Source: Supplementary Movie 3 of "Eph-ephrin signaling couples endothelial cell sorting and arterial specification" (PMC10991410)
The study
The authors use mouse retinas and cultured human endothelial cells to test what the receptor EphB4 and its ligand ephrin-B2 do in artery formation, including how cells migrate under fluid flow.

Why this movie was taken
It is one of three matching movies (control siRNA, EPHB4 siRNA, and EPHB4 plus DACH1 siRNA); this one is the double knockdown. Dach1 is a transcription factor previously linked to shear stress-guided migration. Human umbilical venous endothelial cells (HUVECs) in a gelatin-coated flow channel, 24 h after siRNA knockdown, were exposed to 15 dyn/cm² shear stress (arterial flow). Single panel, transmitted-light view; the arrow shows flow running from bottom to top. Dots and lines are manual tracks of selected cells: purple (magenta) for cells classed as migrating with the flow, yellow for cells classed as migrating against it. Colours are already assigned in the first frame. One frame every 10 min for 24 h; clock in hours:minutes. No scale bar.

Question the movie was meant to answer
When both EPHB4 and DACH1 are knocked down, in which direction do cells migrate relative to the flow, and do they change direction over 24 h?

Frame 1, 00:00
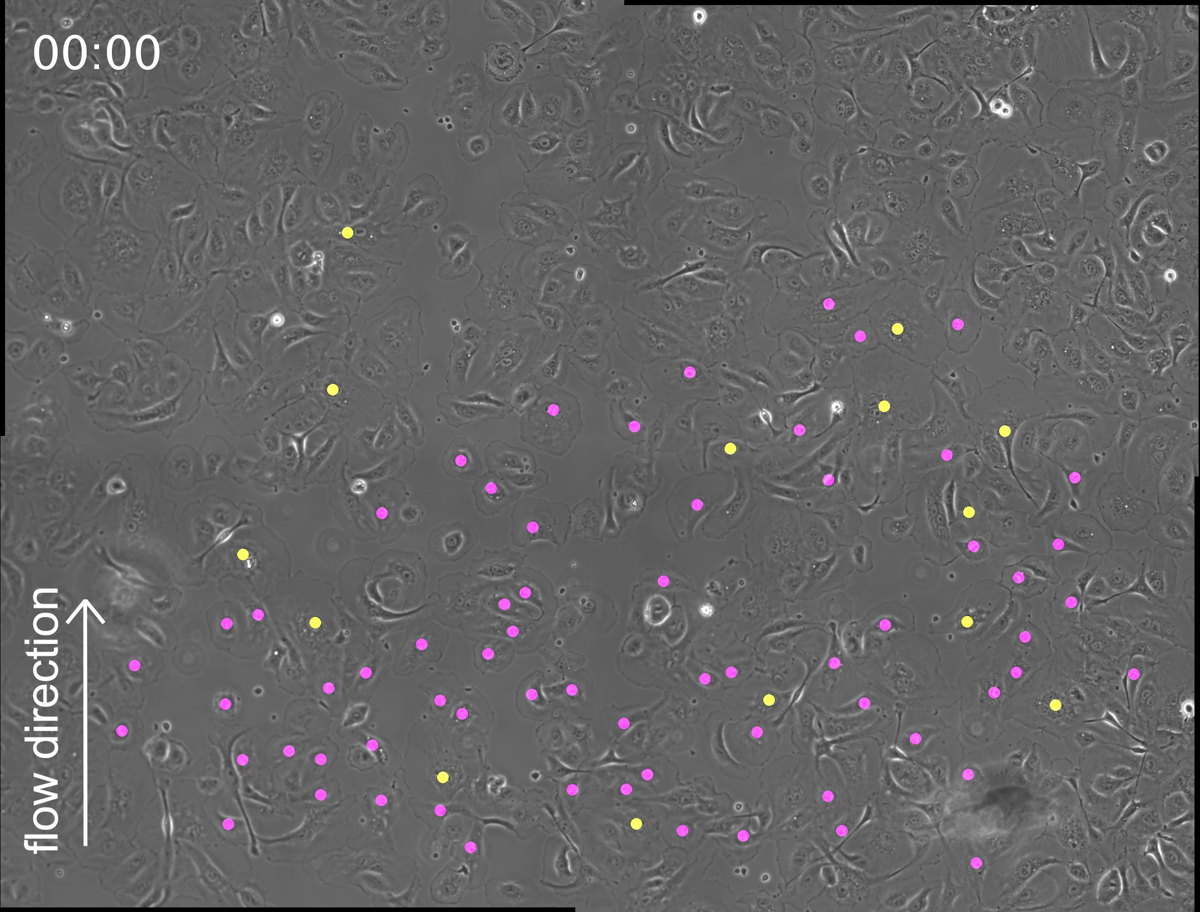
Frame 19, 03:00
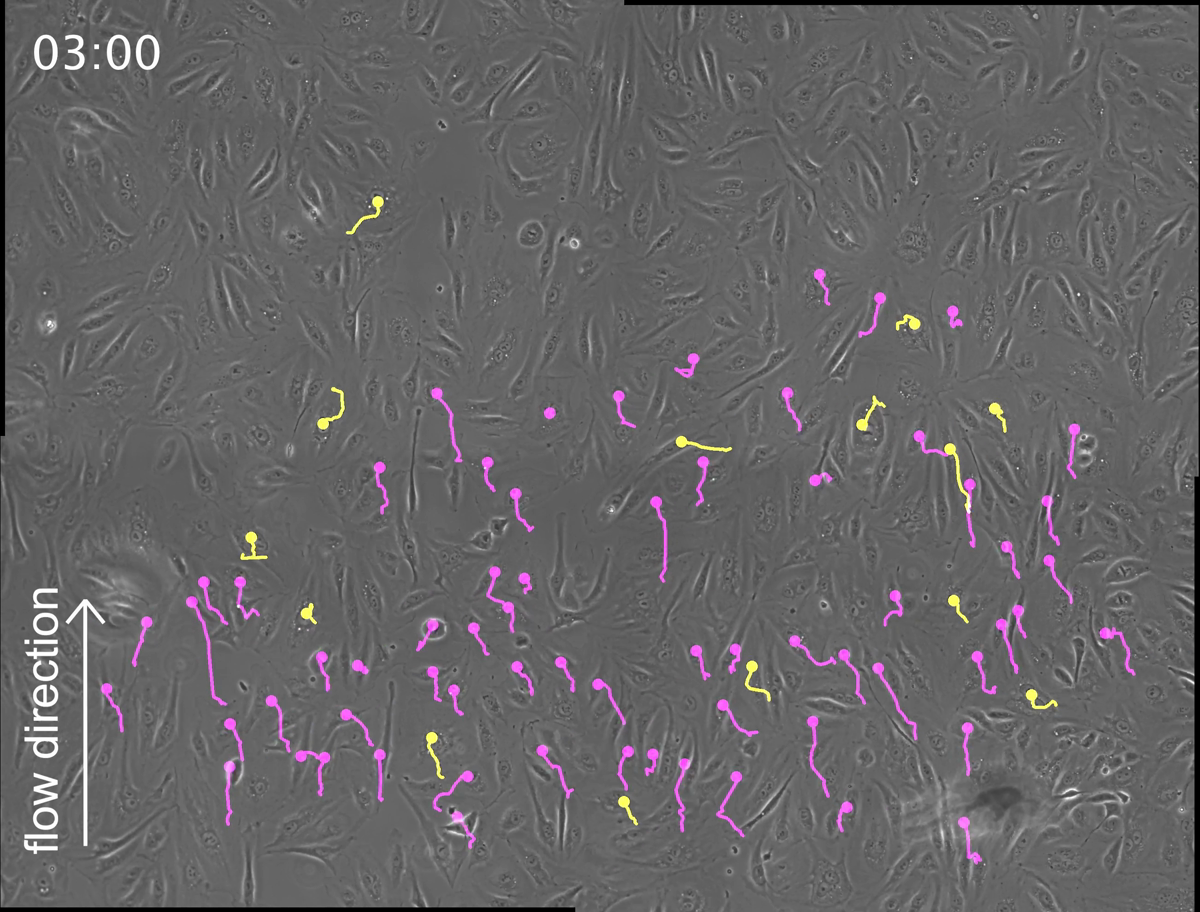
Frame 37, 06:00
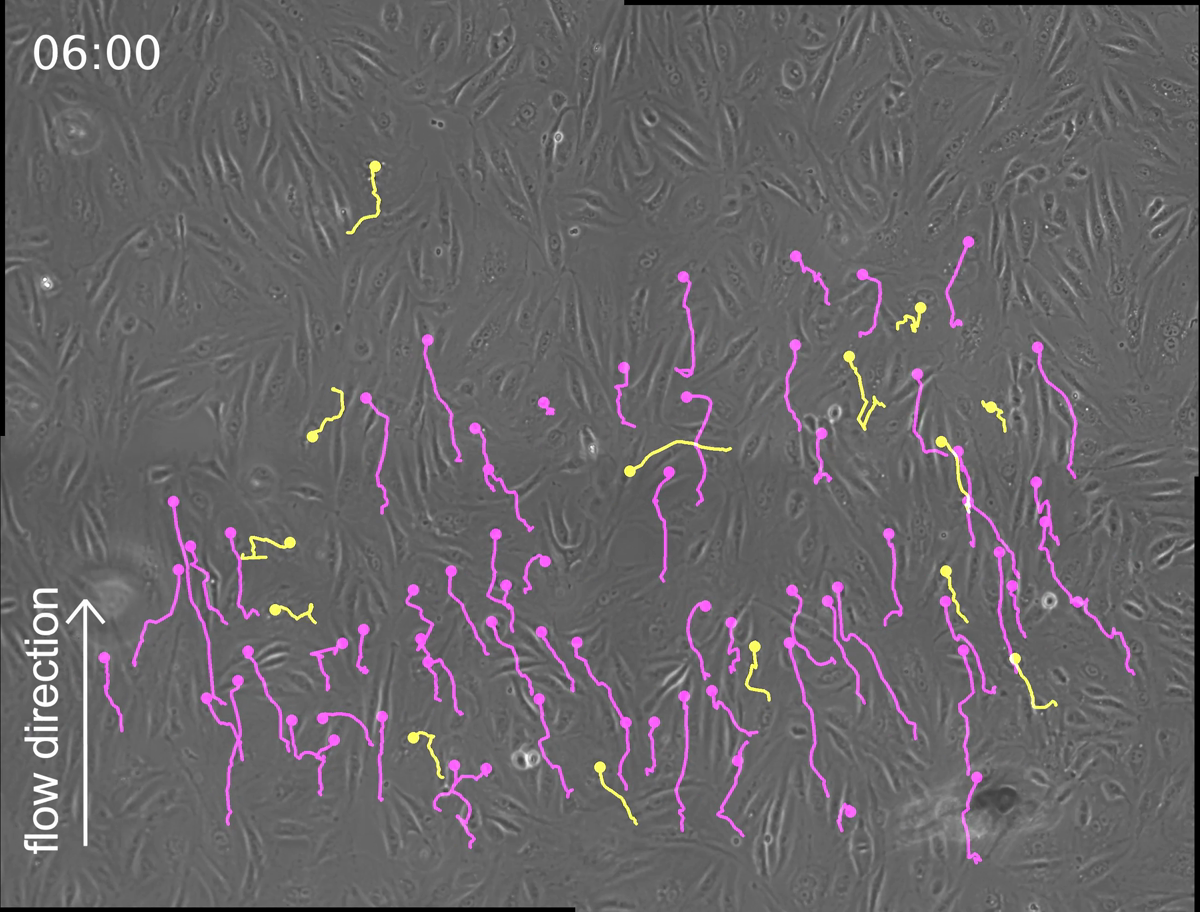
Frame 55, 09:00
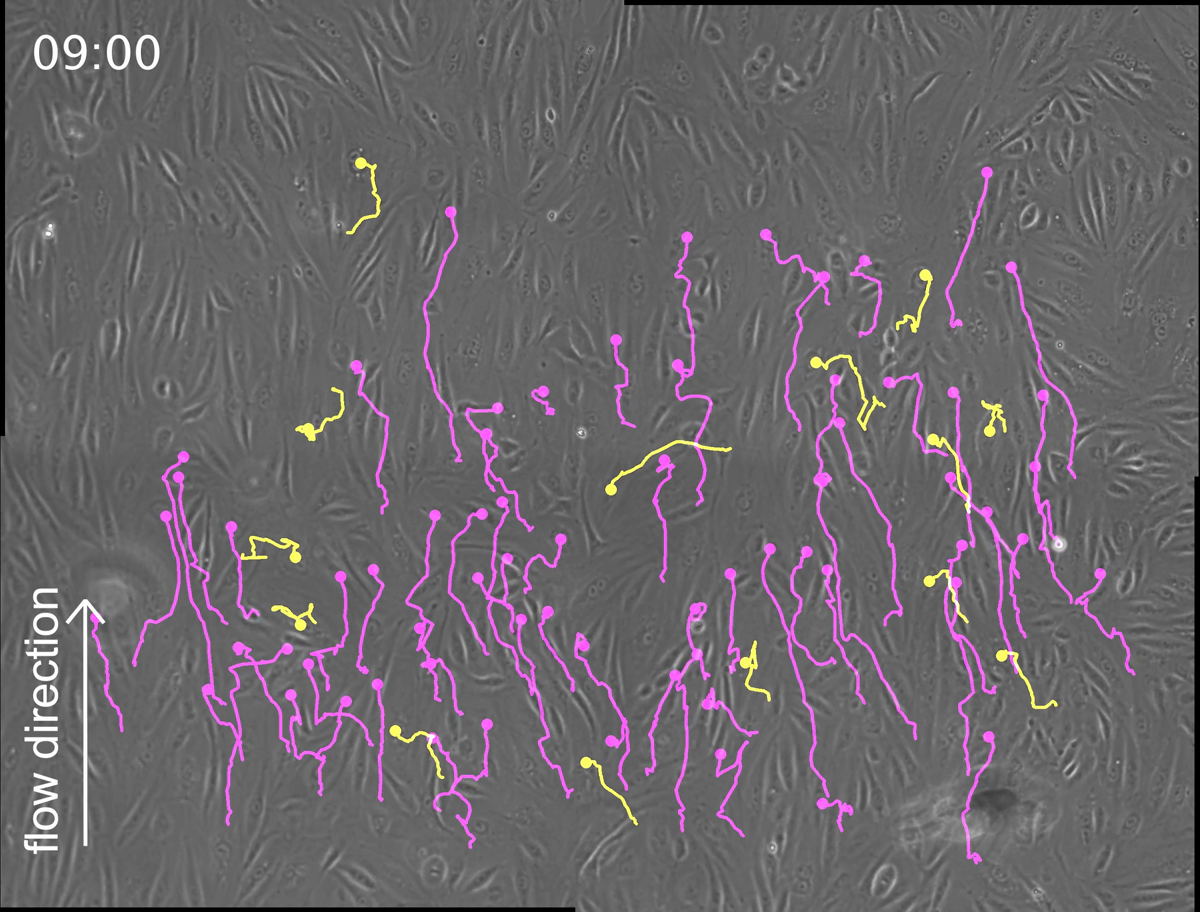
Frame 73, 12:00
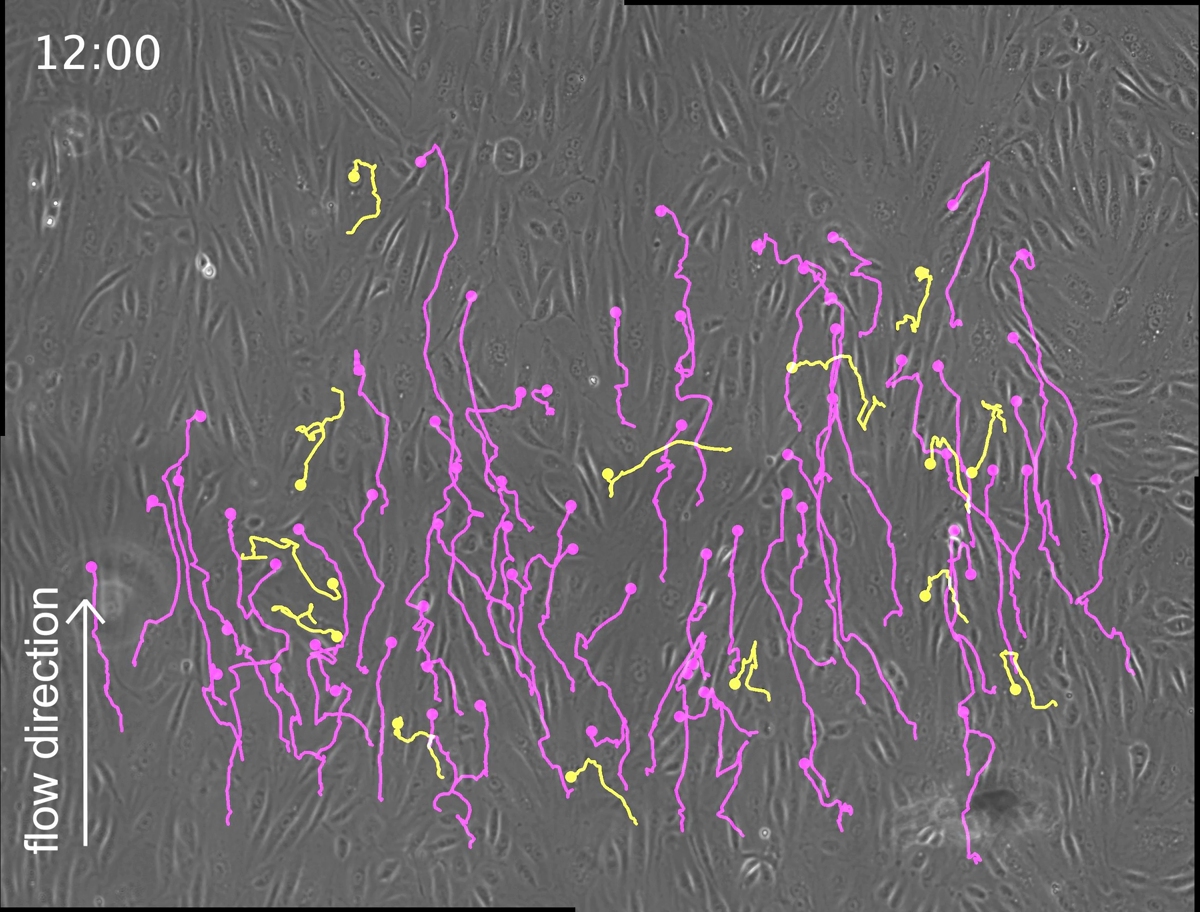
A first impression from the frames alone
Migration has two phases: downstream for about 15 h, then a stall and a net upstream turn under unchanged flow. Frames: nearly all tracked cells first move with flow, including most later classed as against-flow. Downstream gain fades after about 15:00, and upstream steps outnumber downstream ones by 21:00-24:00. A fixed with/against label per cell hides this. Inference: EPHB4 or DACH1 may tune when a slow polarity switch occurs rather than set a fixed direction. My earlier notes put the turn at a different time in each matching movie. Crowding, medium ageing, siRNA dilution or slow shear adaptation could also time it.

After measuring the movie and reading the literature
Vessel cells turn back late against flow
In one film of vessel cells lacking EPHB4 and DACH1, tracked cells moved with the flow for about 17 hours, then stopped and on average crept slightly back against it, a late change that scoring by end position hides.

First, what could not be tested: there is one film per condition, and no DACH1-only film, static control, protein time course or cell count. Any statement about what EPHB4 and DACH1 do to timing is therefore inference.

Vessel cells can migrate with the current or against it. The source paper scores each cell by whether it lies above or below its start after 24 h, and concludes that DACH1 knockdown removes the extra turning caused by EPHB4 loss. The reader noticed that a fixed label hides a time course.

That observation holds in the double-knockdown film. About 76 of 80 tracked cells move downstream in the first 3 h; about 25 of 77 do in the last 3 h. Mean speed falls from 9-12 px/h to zero at 18-21 h and to -2.8 px/h (CI -4.4 to -1.0) at 21-24 h, centred on 17 h. Image motion in areas free of tracks repeats this, +5.4, +1.7, -2.2 px/h, and image defects hardly shift at that time. The retreat is small, 6 of 186 px, and over 18-24 h as a whole the speed cannot be told from zero.

The paired films agree on slowing but not on reversal. At 21-24 h about 6 of 69 siEPHB4 cells and 45 of 74 control cells still move downstream. Of the double-knockdown cells, 41 of 80 fell back at least 30 px, against 59 of 78 in siEPHB4 and 31 of 80 in control; in the double 28 of those 41 stay purple, since every purple cell ends above its start.

Several measurements speak against a genetic timer. With a 50 px criterion the double (24/80) does not exceed control (28/80). Their mean speeds over 15-24 h are equal. Control loses half its speed earlier (10.8 h) than the double (17.2 h). The yellow class turns near 7 h in all three films. The middle of the control field also drifts upstream late. A slow shear adaptation that varies between chambers is thus the best explanation; a delayed rather than cancelled turn remains possible. Crowding, known to set direction in lymphatic endothelium, is weakly disfavoured by image contrast but was not counted.

Individual early and late turns are already drawn in Fig. 8g, and Dach1 is plotted against time since turning in Fig. 8j. Supplementary Fig. 9b has no time axis. New is only the late group slowing and slight retreat without DACH1. Eight literature searches found no direct precedent, but their coverage was poor, and likely close papers could not be opened.

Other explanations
1. Drift or tracking bias: against, checks. About 0.03 for movie 3; drift was not measured in movie 2, and the movie 1 measurement was unusable.

2. Chamber variation in general shear adaptation: for, all three movies slow, only one movie per condition, and the double overlaps control on several measures. Against, the three end speeds follow the genetic order. This is the best explanation, about 0.55.

3. Crowding: for, density decides direction in lymphatic endothelium, as reviewed in PMC13731646. Against, weakly: image contrast, a crude proxy, rises alike in all three movies, and in movie 3 higher-contrast areas at 21-24 h are less upstream (rho +0.37). Cells were not counted, so not excluded. About 0.15.

4. Fading siRNA, especially DACH1 recovering while EPHB4 stays low: would give a late turn; no protein data, untested. About 0.07.

5. Labels assigned by outcome: confirmed as a scoring matter by Methods. Purple/yellow curves are selected on outcome; only all-cell values are used for comparison. Cells were also hand-chosen mostly in the lower part of the field, and cell bootstraps treat neighbours as independent.

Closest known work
PMC10991410 (source, opened): nearest. Same cells, flow and individual early/late turns, with Dach1 against time since turning. Differs: scores by end position, no all-cell time course. What is left as new is only the late slowing and small group retreat in the double-knockdown film.

PMC13731646 (opened, passages): microvascular cells move against flow in shear gradients; reviews density-dependent direction. Differs in cell type and flow; no EPHB4/DACH1 or delayed HUVEC switch in the passages read.

PMC3798183 (opened, passages): HUVEC monolayers polarise against flow; measures centrosome position over minutes to hours, not 24 h migration.

Not opened: PMC3907231 (Ostrowski, unavailable); McCue 2006 on forward and reverse polarity under shear (seen only as a reference title, may be very close); source refs 92, 93 on DACH1 and shear-guided migration (not found).

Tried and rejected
Greedy dot tracker lost cells at crossings; replaced by a global linker. Field position as the cause: for tracks in movie 3, no significant relation of 18-24 h speed to row (rho -0.19, p 0.10) or column, although the 14 lowest cells were slowest (-5.3 px/h); for image windows there is a weak but significant one at 15-21 h (rho about -0.2; at 18-21 h bottom -0.5, top +2.7 px/h), so the lower field turns slightly first. Cells that travelled farthest are less, not more, upstream late (rho 0.53), though travel and late speed are not independent. 'Most later turners' depends on threshold (20, 30, 50 px). Defect tracking in movie 1 gave erratic values; movie 2 was not tested. One wrong paper was opened; one search-budgeted close-up of turning cells could not be run (no calls left).

